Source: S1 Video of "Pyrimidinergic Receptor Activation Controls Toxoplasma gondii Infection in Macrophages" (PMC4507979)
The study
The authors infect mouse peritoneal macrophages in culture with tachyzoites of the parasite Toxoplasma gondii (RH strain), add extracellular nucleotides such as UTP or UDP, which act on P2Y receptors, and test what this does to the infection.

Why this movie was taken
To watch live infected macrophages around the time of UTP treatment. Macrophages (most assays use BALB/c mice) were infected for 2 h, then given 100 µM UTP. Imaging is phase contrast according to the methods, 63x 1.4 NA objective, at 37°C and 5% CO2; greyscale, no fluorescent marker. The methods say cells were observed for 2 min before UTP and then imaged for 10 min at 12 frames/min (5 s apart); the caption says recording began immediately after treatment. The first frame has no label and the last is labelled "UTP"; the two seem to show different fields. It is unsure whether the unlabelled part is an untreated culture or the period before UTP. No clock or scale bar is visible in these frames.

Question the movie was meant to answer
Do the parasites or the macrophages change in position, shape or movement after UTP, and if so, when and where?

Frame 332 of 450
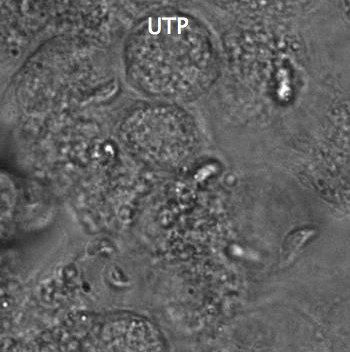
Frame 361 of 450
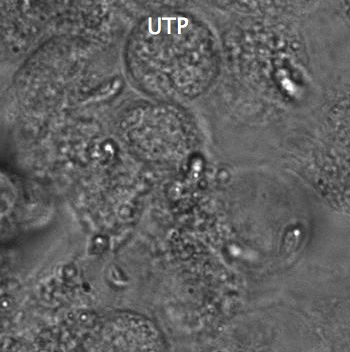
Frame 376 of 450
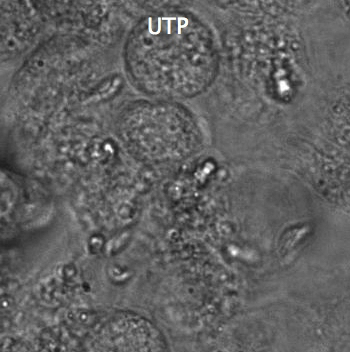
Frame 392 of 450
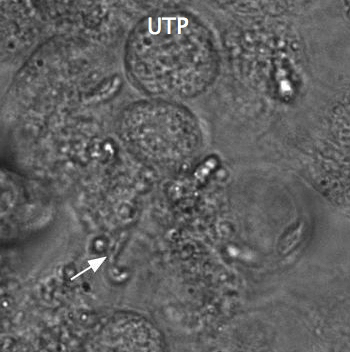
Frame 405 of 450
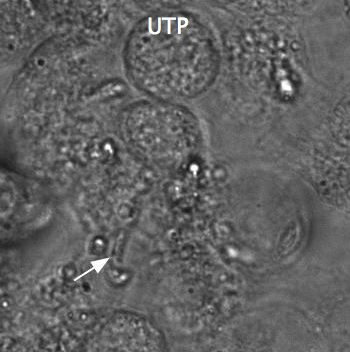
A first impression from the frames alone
One parasite appears to travel past the host nucleus, pause at the border and jump toward the next macrophage. Frames: a curved refractile body lies along the rounded outline at 334, is absent there by 347-360, and a slim pale oval is then beside the dark-rimmed spot. It turns there at 376-411. By 424 its site is empty and the authors' arrow points to a faint arc near the macrophage below. At 442 a slim oval lies beside the lower crescent. Inference: the parasite was free of a stationary vacuole before it reached the border, so deep intracellular gliding followed by egress is possible. Travel over or under a flat macrophage would look the same. Identity across images is inferred, and the last image probably follows a longer gap.

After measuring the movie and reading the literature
Parasite skirts host nucleus before leaving the cell
In one of three exits marked by the authors after UTP, a Toxoplasma parasite can be followed through six images across a macrophage, around the edge of the likely nucleus, to the cell border, where it meets another parasite and one of the two later disappears; whether it was inside the cell or above it was not tested.

Toxoplasma normally sits still in its vacuole until it leaves the host. The first reader suspected that one parasite in a UTP-treated macrophage was already moving inside the cell before reaching its edge. What could not be tested comes first: depth, vacuole state, identity at the border and dependence on UTP have no marker or usable control here. The movement itself is real, in one of the three exits the authors arrow.

The file holds 75 distinct images, each shown about six frames, with negligible drift and no repeats. Subtracting earlier images reveals one body moving in order through six consecutive images: a disturbance in the granular cytoplasm (322), a beaded profile (328), a curved body along the lower edge of the probable nucleus (334, 340), a speckled profile (346), and a slim body at the border (352). On that path the weakest point is 2.8 times baseline, never matched earlier or by 2,996 random paths. A search of the whole UTP part without a preset path again picked out this track; the only other chain listed overlaps the second arrowed exit. The first reader's gap at 347-360 is mostly not there.

At the border the traveller meets a crescent-shaped parasite already in place. The profiles merge in 364, then a dark-rimmed spot and a turning oval remain. At 424 the oval is gone and a faint outline appears beside the next macrophage. Which parasite left is open. The last image follows a break.

The favoured explanation is motility inside the host as the start of early egress. The body is dim among granules, brightens at the border, and leaves granules rearranged at its start. Several results speak against it or do not help: the nuclear area barely moved, some linked chains begin at the upper cell edge, so an approach from there is possible, and the other two arrowed events show no such travel: one body turns in place and stays, the other sits at the margin before moving off. Gliding over or under the cell remains at about 30%.

The paper already reports the exit and shows fixed treated macrophages with parasites apparently outside vacuoles. Gliding before calcium-triggered exit is known, as is hypermotility inside host cells in Neospora. Poor active re-invasion by UTP-released parasites argues against reading the jump as invasion.

What is left as new is one live route. It is a new case of a known kind; a vacuole marker, cytosol dye, fast z-stacks and untreated controls would decide the rest.

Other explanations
1. Gliding over or under a flat macrophage, 30%. FOR: free tachyzoites are in the field, gliding would have similar speed, the nuclear area hardly moved, and some linked chains begin at the upper cell edge. AGAINST: low contrast within the outline, lasting granule rearrangement at the start. Not excluded.
2. A newly invading parasite still moving inside, about 6%. FOR: a free parasite reaches the cell edge earlier; chains begin there. AGAINST: the rod remains, and no entry is seen at 316-322.
3. Organelle motion or an optical wave, about 2%. AGAINST: tachyzoite shape and size at 334-340 and 352, about 18 px per image.
4. Identity swap at the border: the resident leaves and the traveller stays as the dark-rimmed spot, about 40%. FOR: profiles merge in 364; the crescent changes into the upright spot as the traveller arrives. AGAINST: in 376 a spot is at the crescent's place with a slim oval beside it.
5. The 424 outline is a membrane fold of the round macrophage, about 35%. FOR: faint lines run along that edge at 301-326. AGAINST: it appears in one step as the oval vanishes.

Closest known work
NEAREST: PMC4507979 (source, opened). Same event reported as egress, and parasites apparently outside vacuoles in fixed treated macrophages. Left as new: only the live route, in one parasite, past the nuclear outline and its wait beside another parasite.
PMC3514314 (opened): wild-type tachyzoites filmed starting to glide and leaving host cells 1-1.5 min after A23187; vacuole permeabilisation separable from gliding. Same order of events; differs in trigger and stage of infection.
PMC9436145 (opened): calcium-induced egress, host lysis, spasmodic mutant movement. Same class, different trigger.
PMC8986705 (opened): Neospora, hypermotile intracellular tachyzoites before ionophore egress at 42 h, not at 24 h. Same class; other species, cell and stage.
PMC2629126 (opened): vacuole rupture by IRG proteins followed by parasite death; one parasite in an intact vacuole escaped actively as its host died. Differs in trigger and outcome.
PMC4534117 (opened): NO-induced early egress needing motility; cites macrophage precedent (Ji 2013) and ionophore egress shortly after invasion (Caldas 2007), neither opened.
PMC6372287, PMC4711953, PMC4223073, PMC11934331: opened; motility machinery and egress triggers, no such track in the passages read.
PMC6893294: abstract opening only.

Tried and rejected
Drift, repeats and splices as the cause: at most 0.4 px drift, no repeats; steps 334-364 and 424 look like ordinary neighbours away from the event, only 442 is a break. Nuclear recoil as proof of depth: came out against or neutral, 0.2-0.45 px during passage and drifting afterwards. Lasting granule change: clear only near the start; at (165,218) and (152,228) the difference settles at 12-19 and 8-13, close to the 7-22 drift at two control points. Bright spot near (203,207), over 200 grey levels in most images 214-316 and 142 by 328, as the waiting parasite: only a few px wide, may be a granule. Bright rod at the upper edge as the source: it persists, but linked change begins there in some chains, so not fully excluded. Same travel in the other two arrowed events: not seen. The search masks bright arrows and the label, so it could miss travel beneath them. Pre-UTP part as control: 10 images of another field, too short.

